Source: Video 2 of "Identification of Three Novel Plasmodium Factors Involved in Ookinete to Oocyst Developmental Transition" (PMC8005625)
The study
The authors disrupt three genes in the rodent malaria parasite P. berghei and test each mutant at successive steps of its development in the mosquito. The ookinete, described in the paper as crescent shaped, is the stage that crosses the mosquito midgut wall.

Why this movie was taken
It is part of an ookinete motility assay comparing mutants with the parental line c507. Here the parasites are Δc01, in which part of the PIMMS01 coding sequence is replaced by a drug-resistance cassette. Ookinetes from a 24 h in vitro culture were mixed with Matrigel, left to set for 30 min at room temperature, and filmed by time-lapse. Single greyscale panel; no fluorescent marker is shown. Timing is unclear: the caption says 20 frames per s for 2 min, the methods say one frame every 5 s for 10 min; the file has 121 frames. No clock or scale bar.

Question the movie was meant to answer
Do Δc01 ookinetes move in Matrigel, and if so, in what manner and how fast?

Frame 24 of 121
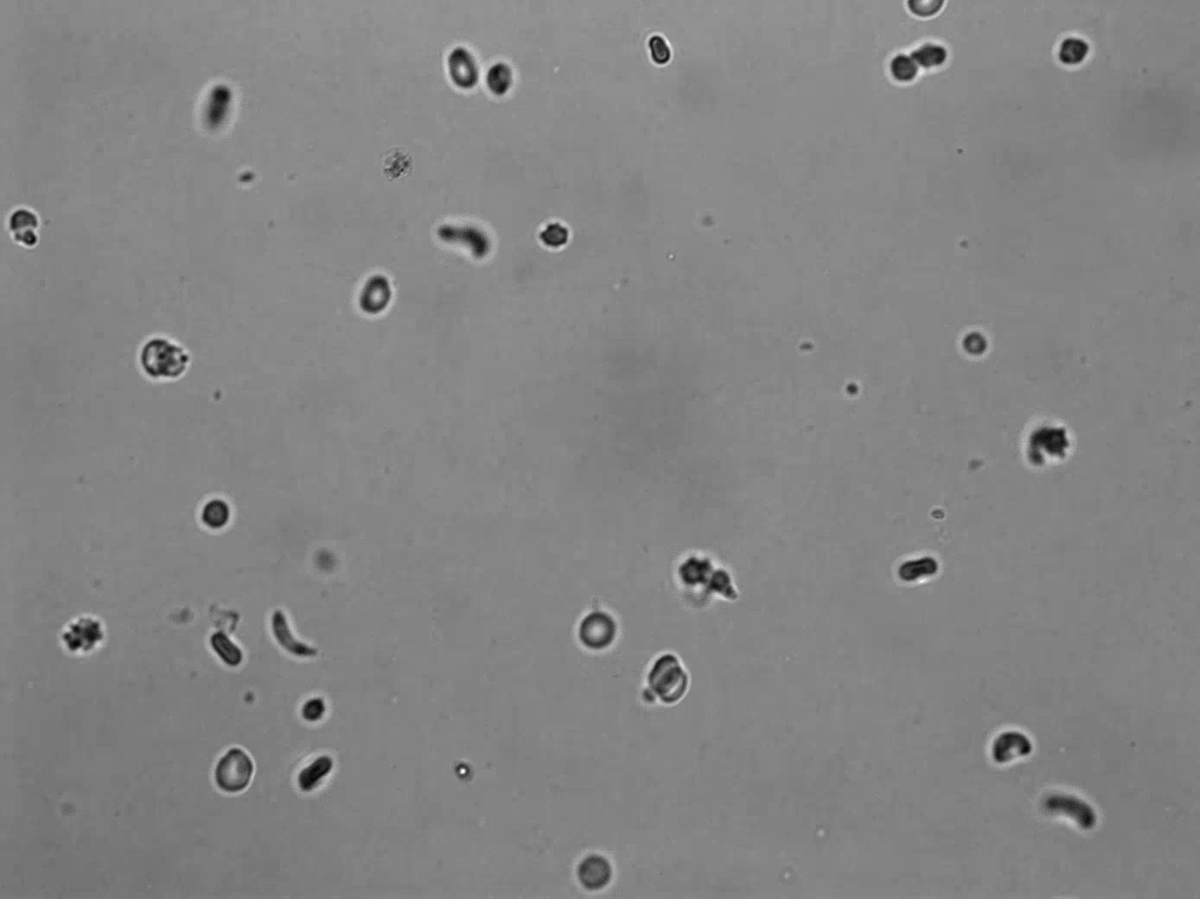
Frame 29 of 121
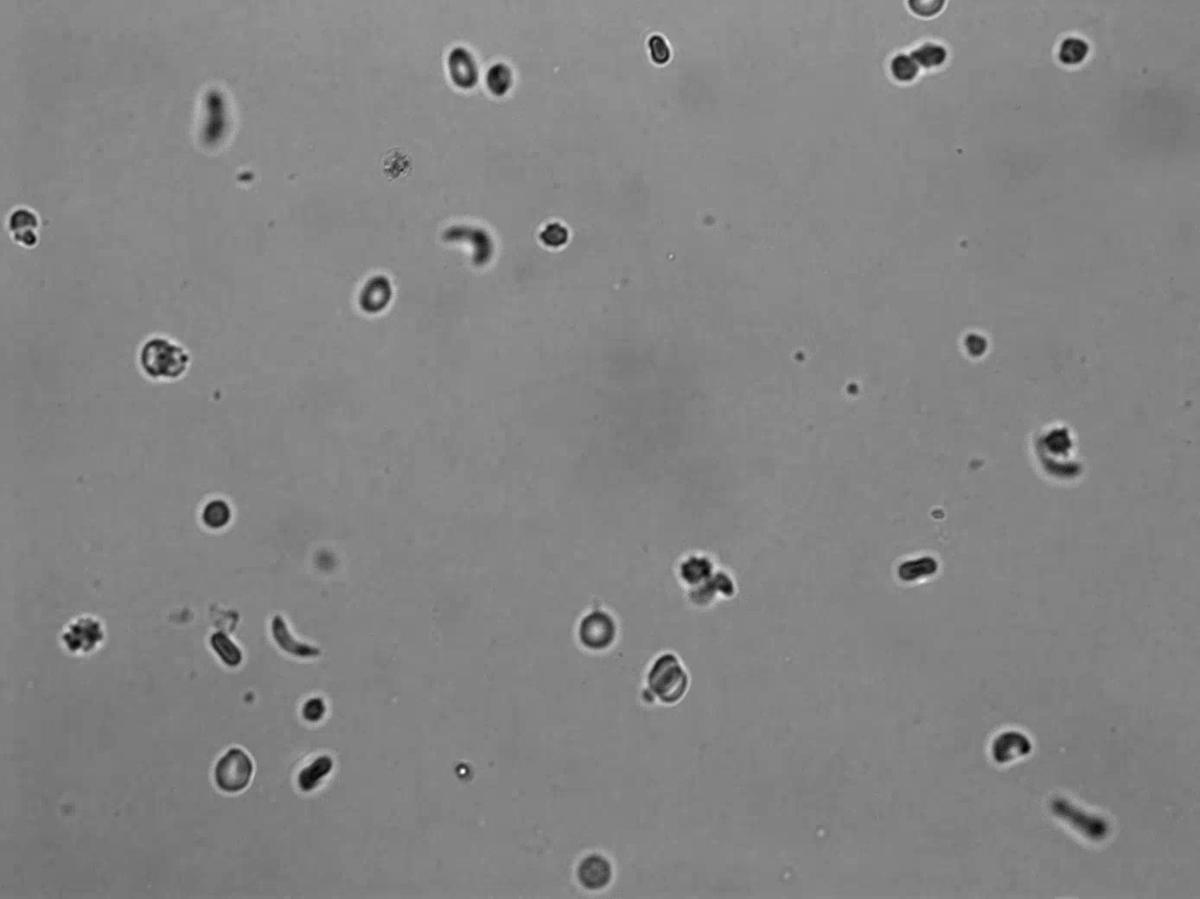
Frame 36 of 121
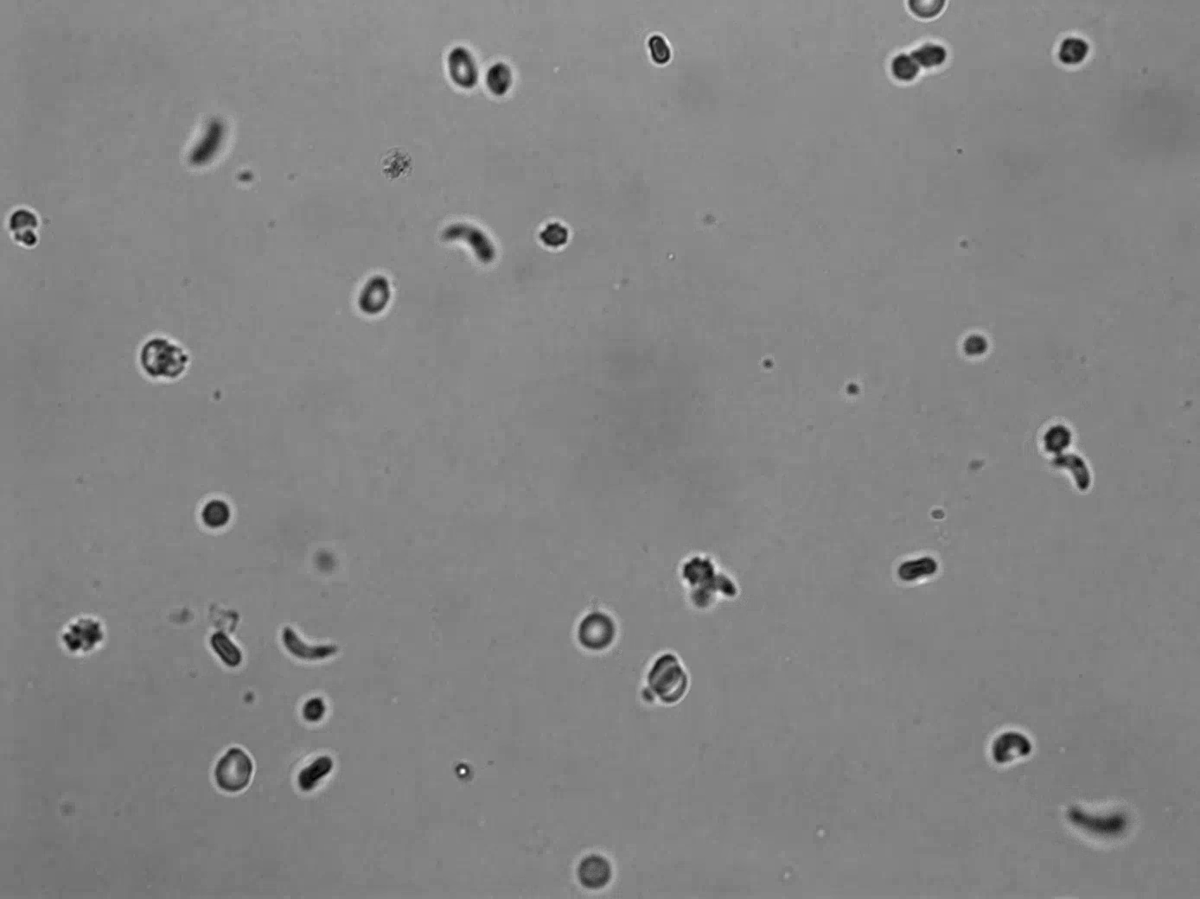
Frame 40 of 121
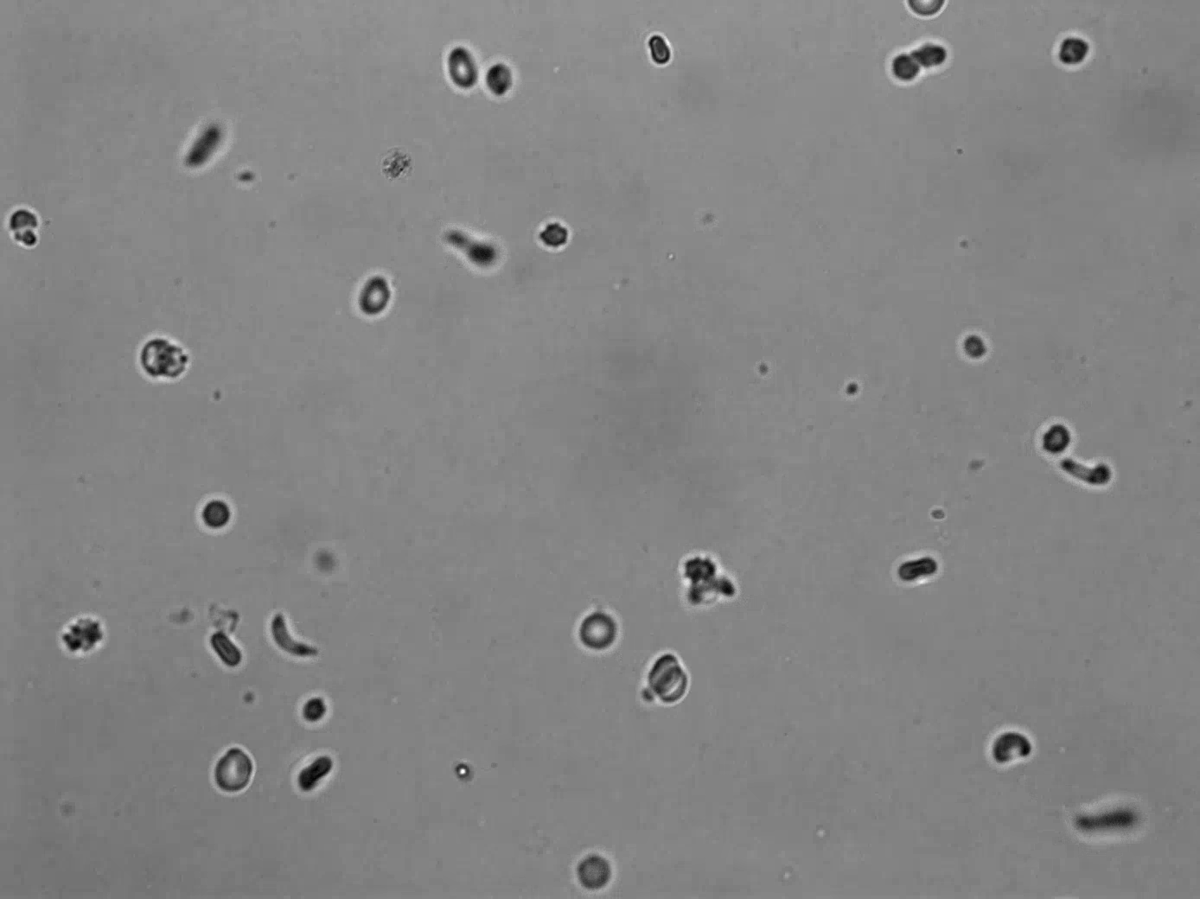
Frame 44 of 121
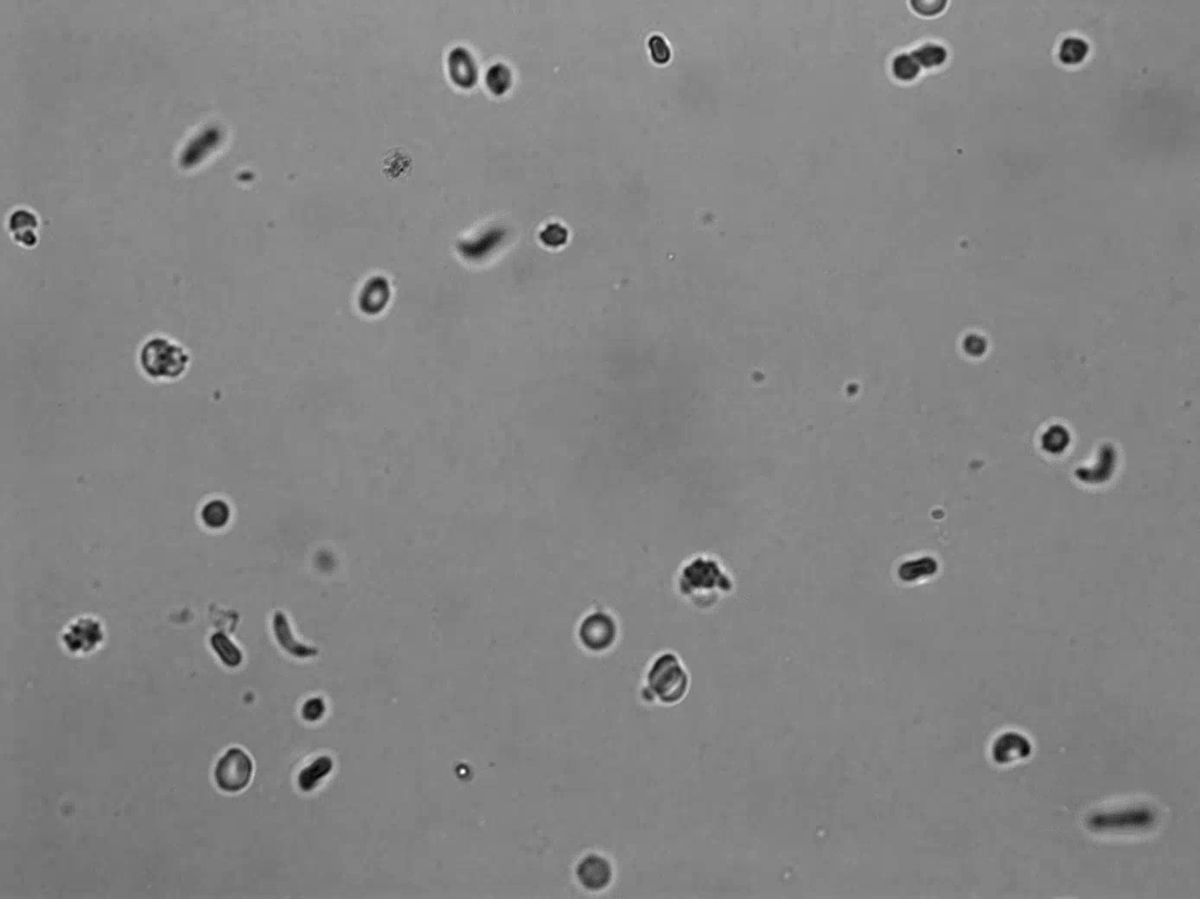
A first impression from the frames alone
A paused ookinete jumps aside, holds, then returns to almost its original place and heading. Seen: this cell is still before and after the event. It shifts by about two-fifths of a body length and swings nearly 40° by frame 31, stays displaced to about frame 36, and is back by about frame 38, while adjacent red cells hold still. Two of the gliders lead with their broader end, whereas this cell jumps toward its thinner end. If polarity is the same, it moved rear-first outward and front-first back. Known: back-and-forth movement over one adhesion site ('patch gliding') has been described in sporozoites with altered adhesins. Inference: a tethered parasite, a brief motor burst followed by gel recoil, or an unseen out-of-focus cell pulling on it could all explain this. It is the only whole-cell reversal in the field.

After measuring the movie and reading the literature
Resting malaria ookinete slides out, then returns
One otherwise motionless malaria ookinete (1 of 6 in the movie) moved about two-fifths of its length, starting along its own curve, waited a few frames, and went back to where it began, once; what moved it is untested.

The cause of this movement is untested: no actin inhibitor, gel beads, apical marker or depth information exists for this file. What can be settled is the movement itself.

Five ookinetes in this field travel. A sixth sits still beside a rod-like red cell, within about 2 px of one place, except for one excursion between frames 28 and 40. Its centroid moves 22-23 px, about two-fifths of its 57 px chord, while its axis swings 34-41 degrees; both ends move. Neighbours move about 0.5 px or less, and raw frames show intermediate positions rather than a splice.

The first reader's 'jumps aside' needs changing. On the way out the cell turns about a point 2-5 px from the centre of its own crescent arc: it slides lengthwise, like a train on a bend. An arc slide with one free parameter fits frames 29-31 at r = 0.98 or better. This does not describe the rest. During the hold the cell is also displaced 3-6 px to the right, and on the return it turns about points 18-26 px from its arc centre. Its curvature tightens slightly. Steps grow outward (3.4, 5.8, 11.5 px), and decay on the return (12.4, 5.4, 0.6 px) with a slow tail. The peak exceeds this movie's gliders (maximum 8.3 px), though not every ookinete-sized track elsewhere (11.8 px in Video 4, uninspected).

I infer a burst of sliding by an anchored parasite, then release and recoil (about 50%). A pull by an unseen strand or cell (25%) would also explain the off-arc shift; ordinary contrast shows no such body, but the brightened view was clipped and cannot exclude a faint one. A motor that truly reverses gets 15%. Whether the outward slide was rear-first is unresolved.

A screen recovered this event as its top hit and gave 0 clear equivalents in 5 other movies; the two largest other hits were contact with another cell and rolling in place. Smaller hits went unchecked, and Videos 6 and 8 unopened. One event cannot speak to PIMMS01.

The source paper gives speeds and helical tracks only (Figure 5; Image_1.pdf). The nearest known behaviour is patch gliding in P. berghei sporozoites, modelled for Toxoplasma. What is left as new is one similar-looking excursion in an ookinete in gel. Interest is modest until it repeats.

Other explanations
(1) Pulled by something unseen (gel strand, or an out-of-focus cell), 25%. FOR: the cell is otherwise inert; a pull on its narrow end would draw it along its axis; the extra rightward shift in the hold and the off-arc return fit an outside force. AGAINST: no blurred body beside it at ordinary contrast and neighbours stay still. The brightened view clipped the background to white, so it cannot exclude a faint body or strand.
(2) Motor-driven both ways (true bidirectional patch gliding), 15%. FOR: similar peak steps out and back (11.5 and 12.4 px). AGAINST: return is not on the arc, and its decay looks more like relaxation; one cycle.
(3) Flow, drift or video artefact, about 5%. AGAINST: still neighbours, smooth intermediates. A very local flow is not excluded.
(4) Rolling about the long axis, about 5%. AGAINST: length and area nearly unchanged, both tips move. Some roll may add to the curvature change.

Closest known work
Nearest: PMC8557484 (opened, passages): P. berghei sporozoites 'patch glide' back and forth over one adhesion point, at peak speeds above productive gliding. Same: out-and-back, fast. Differs: sporozoite; on a substrate. Left as new: one such-looking excursion in an ookinete in gel, cause untested.
PMC11631758 (opened, passages): patch/pendulum gliding in Toxoplasma and P. berghei sporozoites, with an actin-flow model; a cell can switch modes. Differs: no ookinete in the passages read.
PMC6760768 (opened, passages): omd(-) ookinetes in Matrigel stretch without productive movement; says CTRP and CDPK3 mutants do similarly. Differs: stretching, here length nearly constant.
PMC4286792 (opened, passages): 3D ookinete motion; cites stationary rotation, spiralling and straight movement; no reversal in passages returned.
PMC3402405 (opened, passages): IMC1h mutant ookinetes go straight instead of helical.
PMC2742896 (opened, passages): the assay; says Matrigel prevents passive movement.
PMC5438254 (opened, passages): LIMP::GFP sporozoites limp because the rear fails to detach. Differs: shape change, net progress.

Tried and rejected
Drift and splice: rejected. Rolling in place as the whole cause: rejected. Sideways translation: r = 0.54. Pure arc slide for the whole event: rejected for the hold and return. The crop correlation in a check and the view in a check were placed on a neighbouring region and are not used. Leading-end polarity: the picture in a check missed the gliders; one glider (frames 1-11) seems by eye to lead with its broader end; 1 cell without an apical marker, so 'rear-first' stays open. Effect of the mutation: not testable from one event; no clear event in the one other Δc01 movie (Video 3), nor in the one c507 movie (Video 1).

